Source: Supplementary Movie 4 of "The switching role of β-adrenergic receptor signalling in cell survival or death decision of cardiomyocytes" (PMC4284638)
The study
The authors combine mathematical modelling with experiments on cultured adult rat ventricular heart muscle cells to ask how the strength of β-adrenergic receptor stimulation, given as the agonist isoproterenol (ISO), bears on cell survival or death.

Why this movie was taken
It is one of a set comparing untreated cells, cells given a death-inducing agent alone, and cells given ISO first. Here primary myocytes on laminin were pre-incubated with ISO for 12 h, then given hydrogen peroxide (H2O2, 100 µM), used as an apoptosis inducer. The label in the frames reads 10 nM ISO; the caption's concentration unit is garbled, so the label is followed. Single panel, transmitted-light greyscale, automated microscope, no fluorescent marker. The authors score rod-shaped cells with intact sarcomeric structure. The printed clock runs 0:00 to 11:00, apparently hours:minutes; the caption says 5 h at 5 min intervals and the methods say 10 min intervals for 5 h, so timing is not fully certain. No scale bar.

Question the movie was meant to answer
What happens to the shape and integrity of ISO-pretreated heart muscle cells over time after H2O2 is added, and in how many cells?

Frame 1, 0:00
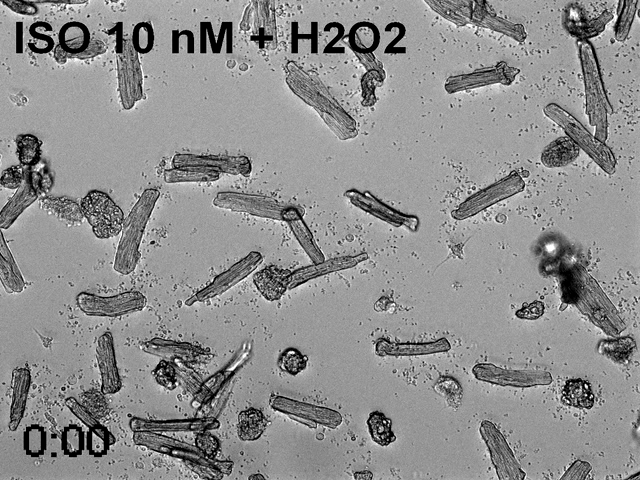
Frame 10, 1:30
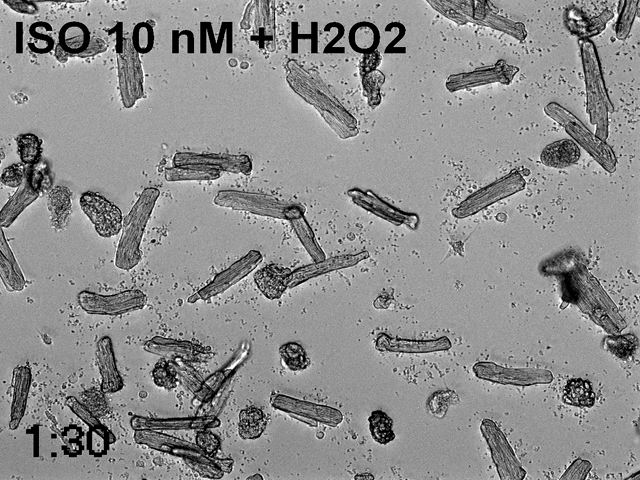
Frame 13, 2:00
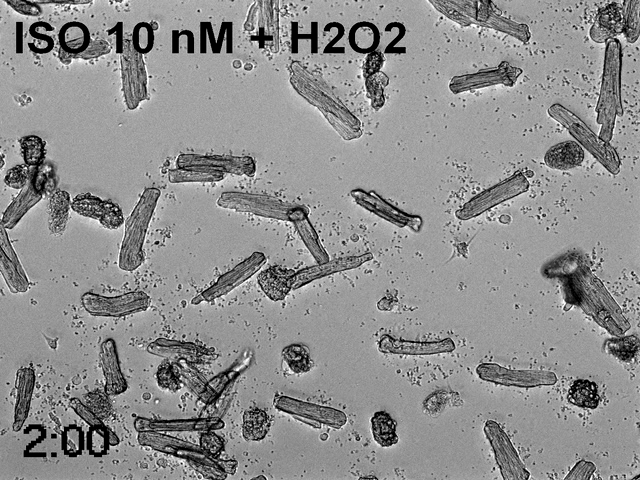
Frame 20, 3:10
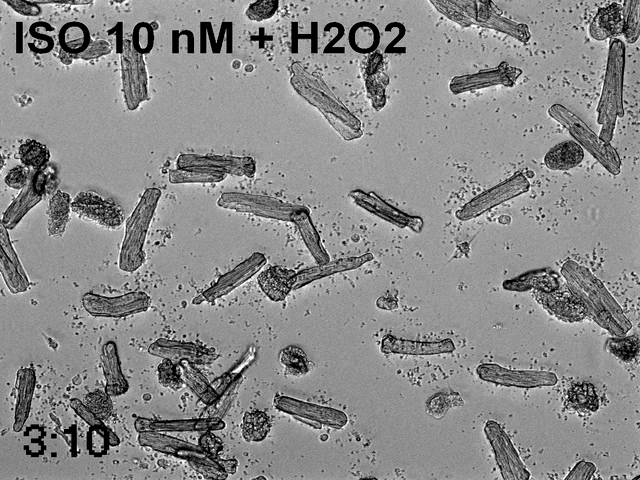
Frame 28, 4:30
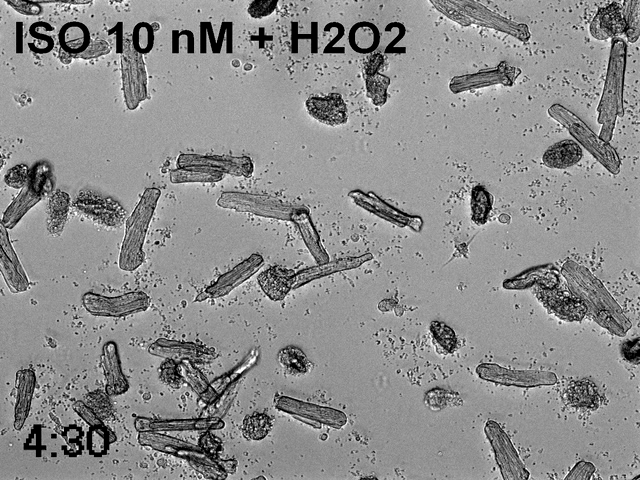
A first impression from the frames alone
Rod losses are regional: nearly all in the sparse upper and middle field, few in the crowded lower left. Seen: most rods in the top strip are lost by 10:00 (the cells under, below and right of the label and along the top edge), leaving mainly the crossed pair at the upper right. In the dense lower-left quadrant almost every elongated cell remains at 11:00, the raised rod lost at about 9:10 being the clear exception. The notes treat losses as scattered individual thresholds. Established: neighbouring cells consume H2O2, so dose per cell depends on density. Inference: local peroxide clearance or locally released catalase may protect crowded cells. Contact alone is not enough, because all three rods of the touching mid-field group die.

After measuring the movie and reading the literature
Patchy heart-cell loss; crowding effect remains unproven
In one field of peroxide-treated heart muscle cells, 11 of 12 rods in the lower left kept an elongated outline against 9 of 24 elsewhere, but this corner effect did not recur in two companion peroxide movies and crowding is not shown to cause it.

Three limits come first: there is a single 10 nM isoproterenol field, I scored it unblinded, and no movie measures peroxide. The cause is therefore untested.

Under peroxide a rod holds its shape for hours and then balls up. Of 36 scored rods, 20 keep an elongated outline to the end: 11 of 12 in the lower-left quadrant and 9 of 24 elsewhere (p=0.0035). The region was picked after the fact. A region-blind scan finds a loss patch in the upper middle, 0 of 8 surviving (p about 0.01). So losses are regional in this field. The wording is too strong, though: six of 18 upper rods survive, and counting visibly degraded rods as failed leaves 8/12 against 8/24, p=0.08.

Crowding is undecided as a cause. Rods with more neighbours within 100 px last longer (rho 0.43), but adjusting for position leaves 0.15, p=0.37; covered area is 0.23, adjusted 0.03. Inside the lower left the sign is negative, and four of its survivors stand outside the dense pile.

In the two other peroxide movies no lower-left rod survives (0/10, 0/3), and the vertical trend changes sign. Two results there do go against a chance reading. Neighbour count within 80 px has the same sign in both (0.30, 0.30; pooled p=0.008, adjusted p=0.041), and in the 10 uM movie a crowded upper-left patch lasts longest while three isolated lower-left rods die early. A first, debris-prone mask also gave a strong area effect, which a second mask did not reproduce.

Neither of two ionomycin movies shows a neighbour benefit; in one the crowded upper-right patch mostly dies, 1 of 9 surviving. That contrast would suit peroxide clearance, but ionomycin kills differently and was timed coarsely. By diffusion, peroxide should even out across a field in about a minute or so (inference).

I favour chance patchiness (about 55%) over local clearance (about 15%), contact or attachment (about 15%), a gradient (about 10%) and scoring alone (about 5%).

Fig. 4 and the passages read report survival per condition, not its location; a word search of the supplement found nothing spatial. Density-dependent peroxide toxicity is already known for whole cultures (PMC4501792). What is left as new is a weak neighbour correlation in 116 rods from three fields; blind scoring of replicate fields with a peroxide sensor or catalase would test it.

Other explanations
(1) Local H2O2 clearance by neighbours, about 15%. For: count80 in 3 of 3 H2O2 movies, and not in 2 of 2 ionomycin movies (pooled count80 -0.12, p=0.29; area80 -0.32, p=0.004). Against: area by the second mask is weak in the other H2O2 movies (area100 0.13, p=0.26; adjusted 0.09), many radii tried without correction, and diffusion (about a minute or so across a field of roughly 460 um, estimated from the Fig. 4g bar; inference, not measured) should even out local differences over hours. Peroxide itself was never measured; ionomycin also differs in how it kills, so the contrast does not prove clearance. (2) Contact, support or attachment without clearance, about 15%. For: nearest-neighbour distance pooled -0.23, p=0.046 in the other H2O2 movies. Against: adjusted p=0.06; 60 v 66 px in main, p=0.19; all three touching mid-field rods die (N, O, P). (3) Well-position, flow or plating gradient, about 10%. For: y correlates more strongly than density in this movie. Against: sign reverses in the 10 uM movie; well position unknown. (4) Scoring and clutter, about 5% as sole cause: it weakens p from 0.0035 to 0.08 but does not remove the excess.

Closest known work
PMC4501792 (passages read) is nearest: it says H2O2 toxicity as a function of cell density has been noted before and argues for dose per cell; it cites Gulden 2010 on cell concentration and H2O2 potency (not opened). Same: density alters peroxide dose. Differs: whole-culture density, not patches within a field, not adult heart cells. PMC11272383 (passages read): dense E. coli collectively degrade H2O2 and protect deficient cells; bacteria and mutation rate. PMC2268624 (word search only, no passage returned). No within-field study in heart cells appeared in searches 15, 16, 21-23, 33, 34, 37. Left as possibly new: only a weak, unproven neighbour correlation within fields.

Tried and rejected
Needed but impossible here: an H2O2 sensor, added catalase, controlled seeding, replicate 10 nM fields, well position. Not done, with calls exhausted: blind rescoring, scoring the control, multiple-test correction. The texture mask (46-55% of the field, much debris) gave strong area effects in the H2O2-only movie (area60 rho 0.55); the darkness mask (28-42%) did not (area80 0.10, area100 0.05). I trust the second more, but it also takes in shading in that movie, so neither area result is decisive. Out-of-focus or tangled objects were left out (main B, K, X2 and several in the others). Ionomycin times came from six sampled time points. Transverse striations are near the pixel limit, so intact sarcomeres were not measured.

